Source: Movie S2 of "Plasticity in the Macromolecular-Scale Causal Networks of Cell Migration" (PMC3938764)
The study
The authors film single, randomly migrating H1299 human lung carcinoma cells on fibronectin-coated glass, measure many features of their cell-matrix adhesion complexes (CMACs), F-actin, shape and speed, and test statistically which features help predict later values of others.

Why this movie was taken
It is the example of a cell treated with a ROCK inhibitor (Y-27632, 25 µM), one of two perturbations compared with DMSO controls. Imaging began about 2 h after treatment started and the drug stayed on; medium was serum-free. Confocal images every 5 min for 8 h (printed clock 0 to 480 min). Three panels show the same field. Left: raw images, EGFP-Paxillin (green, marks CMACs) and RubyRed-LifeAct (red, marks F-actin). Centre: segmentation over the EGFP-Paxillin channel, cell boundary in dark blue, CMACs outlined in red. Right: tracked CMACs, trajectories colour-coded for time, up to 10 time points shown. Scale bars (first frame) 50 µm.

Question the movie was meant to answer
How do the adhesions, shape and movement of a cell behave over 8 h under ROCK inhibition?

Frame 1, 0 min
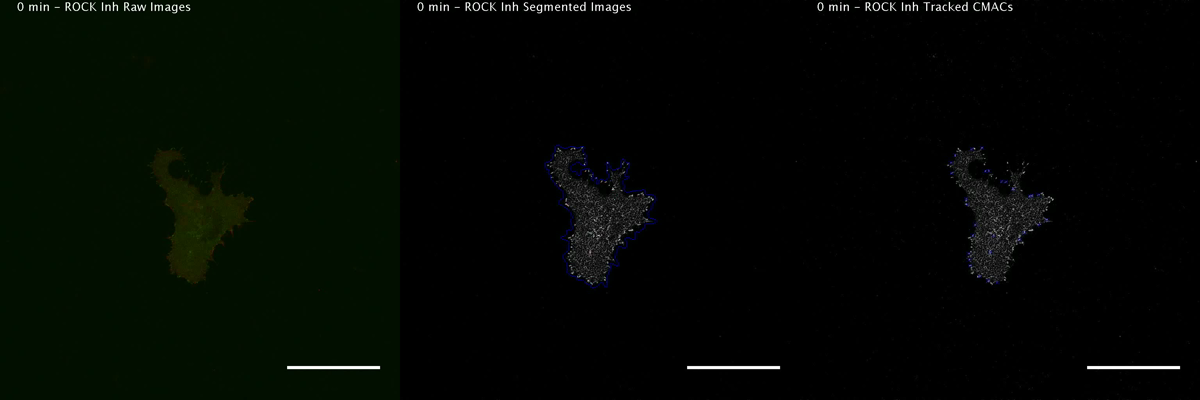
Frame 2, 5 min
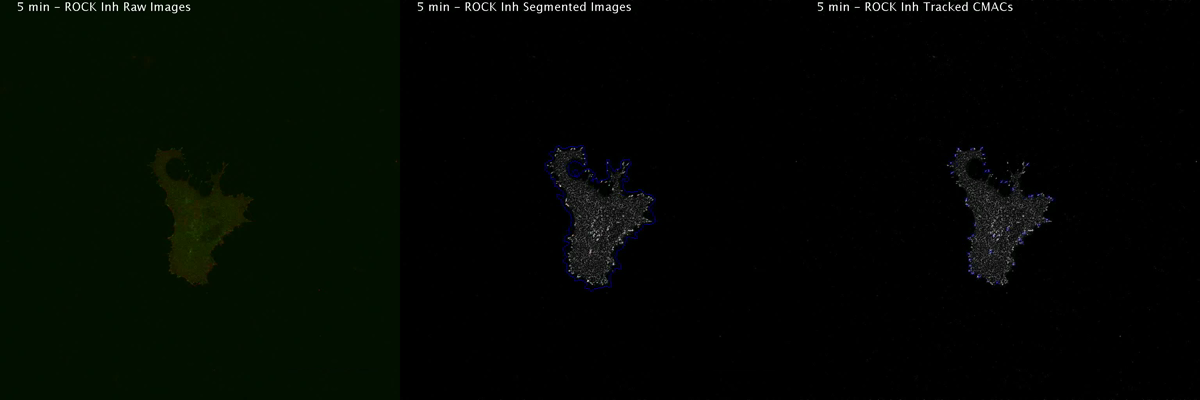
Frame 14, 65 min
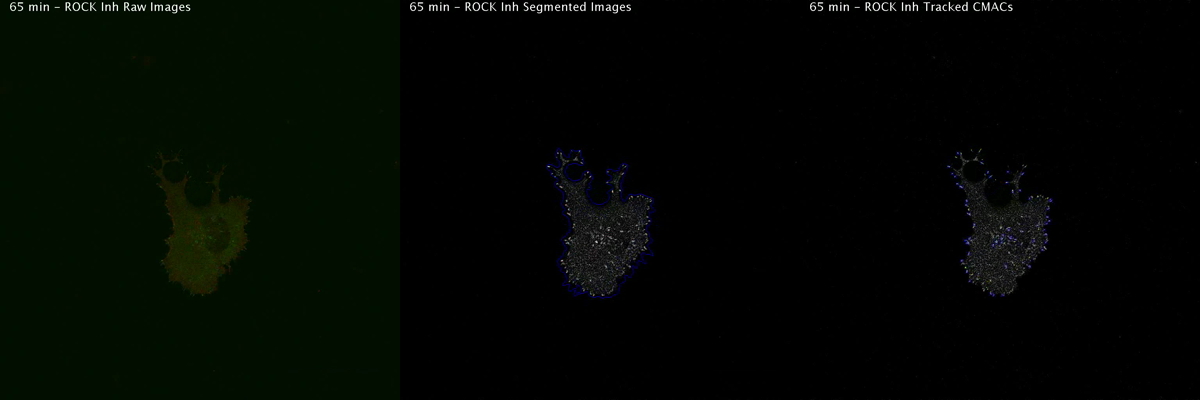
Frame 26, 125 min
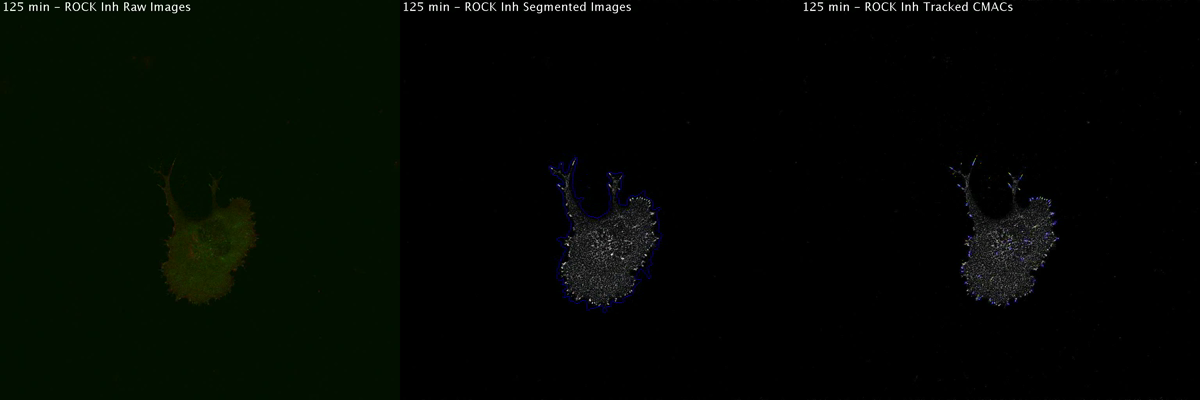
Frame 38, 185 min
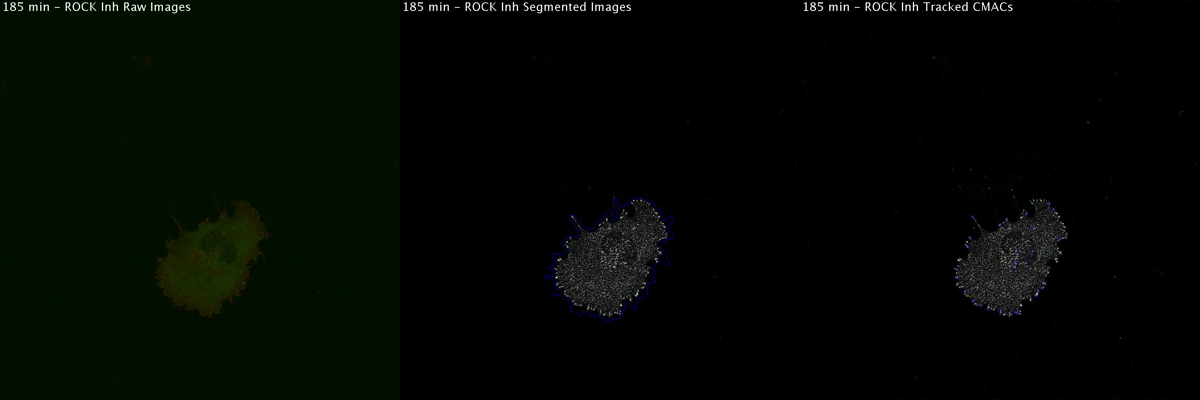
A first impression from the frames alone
Round paxillin-free openings appear or enlarge in thin rear sheets, then merge into the gap, resembling a dewetting process. Seen: at 0-10 min a sharply dark, roughly circular patch about 6 µm wide lies in the web between arm and fork, with a row of small paxillin spots on its outer side. It widens and becomes the open gap by about 40 min. In the same period the curled arm surrounds a near-circular hollow that enlarges to about 10 µm, outlined as an almost closed loop from 10 to 65 min; its inner prong is lost by about 95 min. Established: in endothelial cells, RhoA inactivation can open transcellular tunnels that widen by a dewetting-like process. Inference: this ROCK-inhibited carcinoma cell may lose thin rear area partly by opening holes, leaving adhesive strands as remnants. The notes treat these features only as a curl and a gap. The arm may always have had a side opening, and the start of either hole is not recorded.

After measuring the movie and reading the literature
Rounded rear bays, probably not opening holes
In one drug-treated cancer cell, two round dark patches at the back widen and merge; neither is ever seen fully enclosed, so they are more likely inward-curving edges pulled back between stuck points than holes opening in the cell, though how they began was not filmed.

What cannot be tested comes first. Both openings already exist in frame 1, so neither onset was filmed; there is no membrane label and only one ROCK-inhibited cell.

At the start this cell's rear carries two round dark regions, one inside a curled arm and one in the web between arm and fork. They are real, with both actin and paxillin near background. The web opening grows from 7.5 to 15 µm across in 40 minutes. The arm hollow grows from about 10 to 13 µm in 15 minutes and then stops. At 90-95 minutes the rib between them gives way and they join.

The proposed reading was hole opening, as in endothelial cells with inhibited RhoA. That requires an enclosed stage. None of the two is enclosed in frames 1-17: a path leads out of each without crossing more than 3 counts above background, against about 40 for the cell body. The arm is clearly open. The web is a closer call. In frame 1 its mouth is crossed by adhesion dots and strands and is only 0.7-1.8 µm wide depending on threshold; blurring by one pixel closes it at the lowest thresholds. A continuous rim of 20-30% of body intensity would have been detected, a 10% rim only marginally. By frame 16 both mouths are wide.

Two things exaggerate the closed look: the authors' outline bridges the web mouth in frames 1-3, and compression keeps dim pixels frozen until a refresh at frame 16.

Growth is that of a receding edge. The web bay's right wall stays fixed for 50 minutes while left wall and floor withdraw 7-8 µm. Area increases by about 0.06 µm² per second, against an initial 1.1 in endothelial tunnels, a comparison across cell types that is only suggestive. Circular concave edges between adhesion sites are known, and form without myosin IIA on structured substrates. I infer that the body withdraws between persistent adhesions and edge tension rounds the bays; tension was not measured.

No comparable arm-like bay occurs in the control or Rho-activated movie (0 of 2), though shallow concave edges do. My screen misses the web bay itself, so this absence is weak, and one cell says nothing about a drug effect.

The paper's searched text and every figure offered are silent on this; Figure S4 was not available. A hole that broke its rim before filming remains possible, at about one in ten. The original-resolution images of the first frames would settle the web mouth.

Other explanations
1. True holes whose outer rim broke before frame 1 (about 0.12, mainly the web). For: roundness, dotted mouth only 0.7-1.8 µm open in frame 1 and closed after blur at thresholds 3-4, Rho-pathway inhibition, about 2 h in drug before filming. Against: no closed stage in any frame, one-sided anchored growth, slow growth, arm growth stops at 15 min, no new internal opening of this size seen in the rest of the 8 h.
2. Rim or membrane still closed but too thin or dim (about 0.05). For: movie is 0.54 µm/px against 0.21 originally and compressed; web interior about 4 counts above background in frame 1; a 10% rim would be marginal. Against: that haze falls to about 1 count at the frame-16 refresh, although the bay had by then widened; real strands read about 10-20 counts.
3. Arm that protruded and curled round bare glass: not separable from the main reading for the arm, since its formation predates the movie.
4. Artefact as the whole cause (<0.01): the openings are in both raw channels; only the closed look is partly outline and codec.

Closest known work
Nearest: PMC8391736 (opened): circular invaginated edge arcs between adhesion sites, formed even without myosin IIA. Same: rounded concave edge pinned at adhesions. Differs: U2OS, micropatterns or collagen, no ROCK inhibitor. Left as new: only an unreplicated example in one H1299 cell with deep, merging bays.
PMC10959525 (opened): enclosed tunnels in RhoA-inhibited endothelial cells, at thin periphery, explained by dewetting, opening 1.1 µm²/s. Same: roundness, Rho pathway. Differs: enclosed, onset recorded, faster.
PMC5490010 (opened): tunnels with an actomyosin belt, up to about 10 µm radius, resealing.
PMC9456121 (opened): Y-27632 raises liver endothelial porosity, pores about 0.15 µm.
PMC8185649 (opened): WAVE complex at tunnel edges during sealing.
PMC9950420 (not opened; abstract): retraction fibres.

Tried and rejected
Enclosed-hole detection across all three movies: inspected hits in the main movie were gaps between filopodia or edge spikes; others were small and scattered, or texture in dim cells at high thresholds; not every hit was inspected. The small loop at the arm's upper left (frames 12-15, about 8 µm²) is gone at the frame-16 refresh and bounded by 1-5 counts. A fork loop at frames 6-8 (about 6 µm²) is strand-bounded at 4 counts. Near-closed-bay test: finds the arm hollow in frames 1-15 (its own positive control) and nothing else but one 16-px hit; it does not pick out the web bay, so it is not a sensitive screen for such bays. Mouth-width test: weakened my earlier statement that the web is plainly open in frame 1. Growth-law fitting not pursued: 5 min sampling cannot discriminate.

